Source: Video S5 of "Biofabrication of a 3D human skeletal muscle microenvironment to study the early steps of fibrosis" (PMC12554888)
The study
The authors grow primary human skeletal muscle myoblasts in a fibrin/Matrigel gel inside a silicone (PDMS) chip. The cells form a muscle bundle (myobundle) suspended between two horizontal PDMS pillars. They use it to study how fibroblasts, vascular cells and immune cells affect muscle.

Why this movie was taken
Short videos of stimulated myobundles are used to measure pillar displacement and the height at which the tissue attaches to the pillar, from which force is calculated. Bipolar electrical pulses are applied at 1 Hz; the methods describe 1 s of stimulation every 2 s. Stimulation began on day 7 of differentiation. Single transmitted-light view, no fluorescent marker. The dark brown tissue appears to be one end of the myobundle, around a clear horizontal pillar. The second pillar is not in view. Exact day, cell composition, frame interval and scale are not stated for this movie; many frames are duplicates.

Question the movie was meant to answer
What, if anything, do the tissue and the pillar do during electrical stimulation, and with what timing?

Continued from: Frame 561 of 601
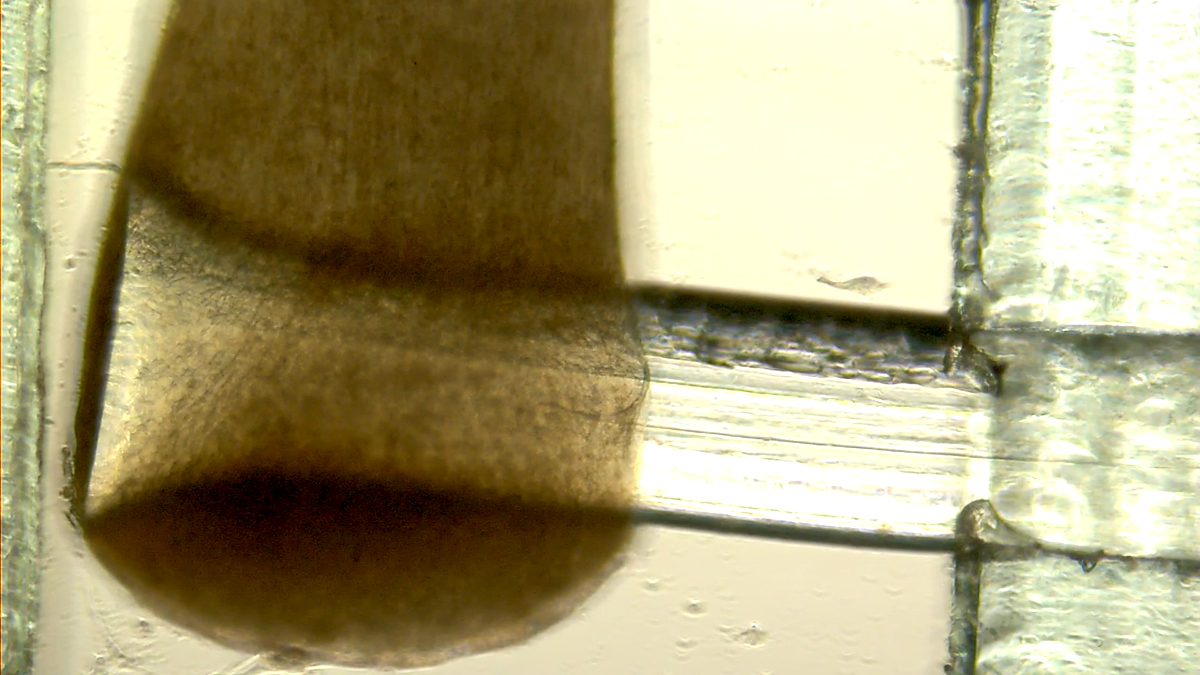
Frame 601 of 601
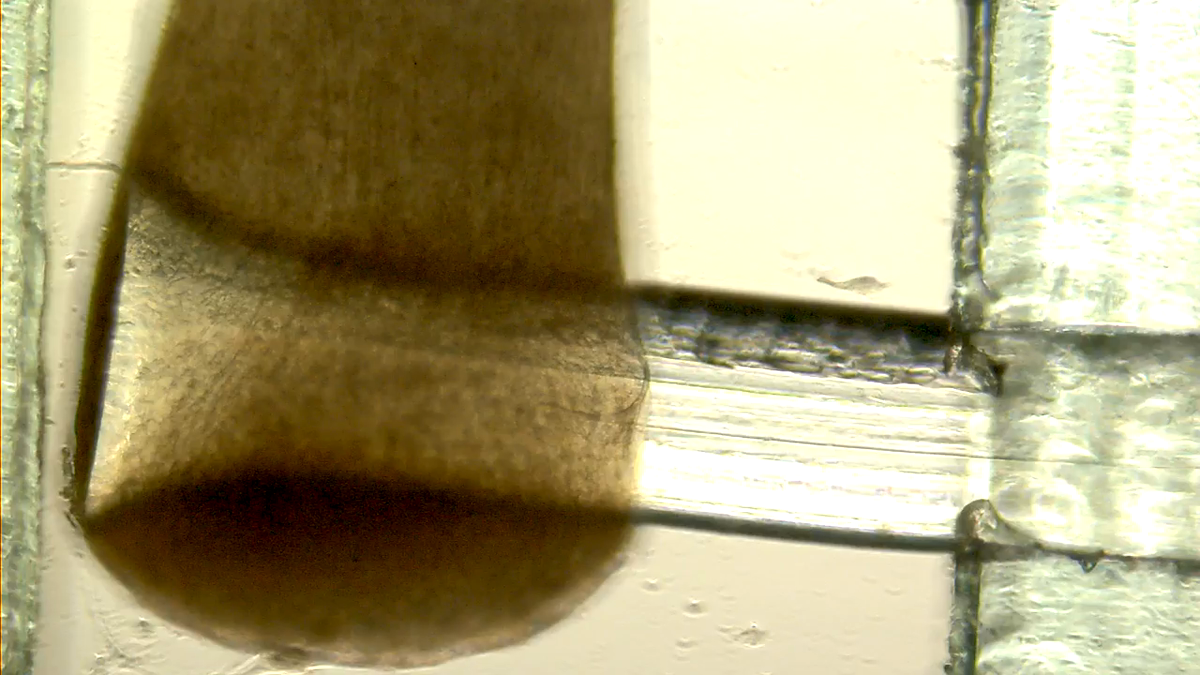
The myobundle twitches a tenth time, on the predicted beat, and ends the movie almost fully relaxed. It is at rest at frame 567. The pull is under way by frame 569 and peaks at frame 573, with the pillar's free end, the rounded cap and the fanned cells and matrix displaced toward the bundle's body and the fixed base still. About a quarter remains at frame 581, under a tenth at frame 585 and a few percent at the end.

Ten twitches through the movie, about 62 frames apart and equal in size to within a few percent, make pulses pacing the myotubes the best explanation, though no stimulus marker proves it. Each trigger probably releases calcium in many myotubes together, and reuptake then lets the elastic pillar return to its resting bend. The active force is a brief addition to the standing tension, with no visible fatigue, fusion of twitches, contracture or slip.

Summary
The myobundle works as a small muscle pulling on an elastic PDMS anchor. Its standing tension, probably from compacted matrix and cell traction, appears to keep the pillar bent. On top of this, its myotubes add ten brief twitches, beginning near frames 15, 77, 139, 200, 262, 324, 384, 446, 507 and 569, about 62 frames apart. The one shorter interval, of about 60 frames, follows an apparent skip in the recording near frame 330.

Each time, the free end, the fanned tissue and the cap move together toward the bundle's body. The pull peaks within about 4–6 frames, at roughly 5% of the pillar's thickness. Half is lost about 5 frames later and nine-tenths about 12 frames later, followed by a slow tail. The fixed base stays still. The striated shaft moves less than the pillar beside it, so the tissue between them shortens, by about 1%. Calcium release and cross-bridge cycling would produce the pull; calcium reuptake and pillar elasticity would produce the recoil. The resting bend is regained each time, without visible fatigue, contracture or slip.

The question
The movie largely answers it. The tissue contracts and bends the pillar, then both recover, ten times, at equal intervals and to within a few percent of the same size. There is one pull per cycle, and the pillar is within a tenth of its rest position for almost three-quarters of the cycle. Stimulus pacing is the best explanation, and the study labels the recording as 1 Hz stimulation. No pulse marker or unstimulated control proves it, and human myobundles can also twitch spontaneously (PMC4337710).

If one cycle is 1 s, the pull takes roughly 0.1 s, half-relaxation a little under 0.1 s and nine-tenths of the recovery about 0.2 s. One pulse every 2 s, which the protocol's 1 s in every 2 s could give, would double these times. Attachment looks stable, but force cannot be calculated without scale and pillar stiffness.

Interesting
1. The myobundle relaxes more slowly than it contracts, and its shaft recovers one or two frames before the pillar's tip. Calcium reuptake or cross-bridge detachment may limit relaxation. Bare pillars in the study's bending tests also recoil quickly and then creep back, so PDMS probably contributes to the slow tail. I am sure of the asymmetry, but not its cause. High-speed calcium and force imaging, partial SERCA inhibition and releasing a bare pillar after an equally brief bend would separate them.

2. The muscle's ten pulls agree to within a few percent, with no staircase or fatigue. Excitability and calcium stores probably recover fully between triggers. I am fairly sure of the constancy over ten beats. Longer recordings across pulse frequencies, with caffeine to probe calcium stores, would test this reserve.

3. The myobundle's standing load seems larger than its twitch force, and the cap appears to ride along passively. Matrix or non-muscle traction may dominate, which would matter for fibrosis. I am less sure: bare pillars stand straight, but this pillar's own unloaded angle is unknown and its two edges give very different estimates of the standing bend. In another muscle chip, dissolving the tissue let the posts return to their original position, which revealed its resting tension (PMC7906603). Blebbistatin, then cutting the bundle, would separate active from passive tension here; α-actinin and collagen staining would show whether the cap contains aligned muscle.

